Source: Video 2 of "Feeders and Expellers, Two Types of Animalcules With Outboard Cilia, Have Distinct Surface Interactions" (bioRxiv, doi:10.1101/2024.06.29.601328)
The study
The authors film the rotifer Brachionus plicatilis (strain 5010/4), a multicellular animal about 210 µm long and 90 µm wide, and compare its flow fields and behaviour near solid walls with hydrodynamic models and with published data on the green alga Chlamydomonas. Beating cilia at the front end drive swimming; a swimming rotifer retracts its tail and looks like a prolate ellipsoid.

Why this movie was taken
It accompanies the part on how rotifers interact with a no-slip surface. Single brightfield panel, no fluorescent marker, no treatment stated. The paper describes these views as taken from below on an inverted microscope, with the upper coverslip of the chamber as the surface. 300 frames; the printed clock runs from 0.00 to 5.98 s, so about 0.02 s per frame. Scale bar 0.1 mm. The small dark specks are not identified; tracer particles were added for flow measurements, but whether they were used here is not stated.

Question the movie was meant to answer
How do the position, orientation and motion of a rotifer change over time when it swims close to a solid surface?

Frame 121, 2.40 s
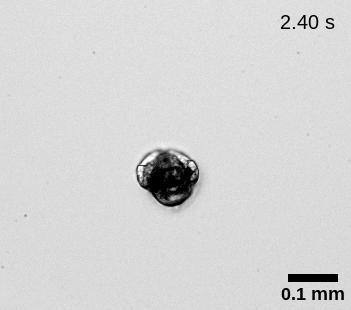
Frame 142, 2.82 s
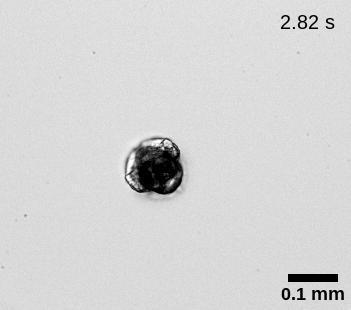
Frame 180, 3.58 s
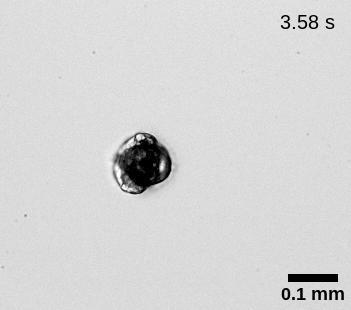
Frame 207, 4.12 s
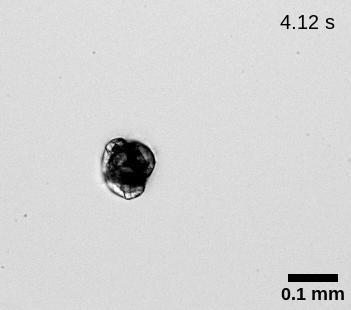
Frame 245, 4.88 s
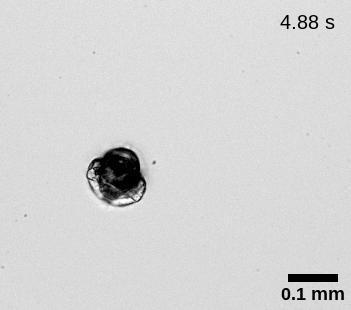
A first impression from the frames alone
Spin and slide may be one motion: pivoting about a nearly fixed point near one flank. Seen: the body centre follows an arc of roughly 0.05-0.06 mm radius, about half to two-thirds of a loop, while the body turns about 255 degrees in the same sense. Dividing the slide speeds in the notes by the spin rates gives about 0.04-0.06 mm throughout, even though both rates fluctuate. Slide and spin also dip together near 3.1-3.4 s and 4.4-4.5 s. By eye, the centre of the arc stays near the edge of the body by the same flank, first at one side of the animal, then below it, then at the other side. Inference: the animal may swivel about a contact point (coronal cilia, one lobe or an extended foot) instead of sliding freely. A free swimmer whose thrust and torque both scale with ciliary activity would give the same ratio at low Reynolds number, so the movie does not decide between them. Either way, the animal stays over a patch about one body wide, which the notes do not say.

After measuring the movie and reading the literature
Wall-trapped rotifers can spin off-centre in small loops
A rotifer trapped head-on under glass does not spin in place but carries its body round about two-thirds of a small loop as it turns, and 5 of 7 slow tracks in a second movie also loop, but the movies cannot show whether the animal pivots on a contact point or slides freely.

First, what is missing. The deciding tests, a side view of the contact and many loops with body orientation resolved, cannot be made from these movies. The cause of the motion is untested, and the main movie holds one animal for less than one loop.

What is seen: after pitching head-on to the coverslip, the animal does not merely spin. From frame 96 to 300 it turns about 253° while its centre travels 239° in the same sense round a 54 µm circle. Fixed specks and three agreeing registrations exclude drift and tracking error. On average it turns about a point 52-54 µm from the centre, at one lateral lobe margin. The first reader was right about that.

The stricter wording fails. Slide divided by spin ranges from 28 to 91 µm, and the two correlate only moderately (r about 0.55). The instantaneous centre scatters by 25 µm at short lag and 11 µm at 0.96 s, against 0.2 µm in-plane error. Body wobble is not in that error and could explain part of it. Nor does a tight average pivot imply an anchor: constant body-frame velocity with the measured spin fits a pivot better than the animal does.

In Video 3, 5 of 7 tracks with slow, end-on stretches contain more than 220° of looping, at 22-55 µm radius; four turn counterclockwise and one clockwise. Two tracks, and 6 of 11 stretches, did not pass. Where the centre could be followed it moved about 20 µm in 3 of 3, which speaks against a permanent tether. Against free sliding, one of these then held its centre within about 5 µm for 7 s, as a contact that re-seats might. Spin is not visible in Video 3, so spin-loop coupling rests on one animal.

I lean towards a trapped swimmer free to slide, with thrust slightly off axis (50%), over soft contact near one corona lobe (35%); coning and a rigid tether are less likely. These are inferences.

The preprint reports the spin, about 5 s per turn, and calls the state attachment. It does not describe the orbit, but ring-like slow clusters are plotted in Fig. 4a; Figs 1-3 add nothing on it. Spinning about a loose attachment and free circling are both known in sperm. What is left as new is a small kinematic detail: the offset, the loop radius and the shifting centre of rotifers recorded as stuck.

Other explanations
1. Soft or creeping contact near one corona lobe, about 35%. FOR: the pivot lies at one lobe margin, 52-54 µm off centre, comparable to the paper's bundle offset w of about 40 µm; the paper calls the state attachment and quotes attachment by the head; a steady 7 s centre in track 8, then a shift, looks like re-seating. AGAINST: the wandering instantaneous centre, which is not decisive because a few degrees of wobble could move the outline by the 7 µm residual (inference).
2. Head pinned and body coning, about 10%. A 54 µm orbit at a 100 µm lever arm needs about 30° tilt. The mean outline aspect is 1.07 and its long axis is not locked to the radius, but lever arm and true body section are assumed.
3. Rigid tether or extended foot at one permanent point, under 5%. None is visible, and centres moved in 3 of 3 followed tracks.
4. Stage drift, bulk flow or tracking artefact, under 1%: specks fixed, registrations agree, no duplicated frames.

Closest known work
Nearest: the source preprint 10.1101/2024.06.29.601328 (opened): same animals, same spin, loops visible in Fig. 4a; left as new is only the measured offset, radius and moving centre.
PMC4354980 (passages read): mouse sperm loosely tethered at the head rotate about the attachment site; free ones swim in circles. Same two readings, different cell.
PMC8187229 (passages read): simulated chiral ciliary waves give spin with thin helices; no wall trapping.
PMC3794946 (passages read): ciliates trapped at the water-air interface; mentions bacteria circling near walls.
PMC12473341 (passages read): B. plicatilis in small circular patterns at high BPA, read as toxicity; no body-spin analysis in those passages.
PMC4438609 (abstract only): E. coli circles at walls.
Five searches on rotifers found no direct match.

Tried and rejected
- Constant slide-to-spin ratio: rejected, CV 0.22-0.30.
- Tight pivot residual as evidence of an anchor: rejected, 12% of time-shifted records fit as tightly and a constant-velocity body fits better.
- My earlier statement that loop centres creep by about a radius (35 µm) per turn: withdrawn. It came from one animal and a heading-based loop split; the fitted-centre test gives about 20 µm and then a steady 7 s.
- Four counterclockwise tracks as shared handedness: withdrawn, 4 of 5 now, and net turn depends on smoothing (-783° or -1078° for track 8).
- Matching to a free-swimming helix: unusable, lateral deviations 10-191 µm mixed with path curvature. Free runs are not a clean control: 11 of 13 turn 55° or less, 2 turn 127° and 151°.
- First synthetic control started at the true answer; repeated with perturbed starts.

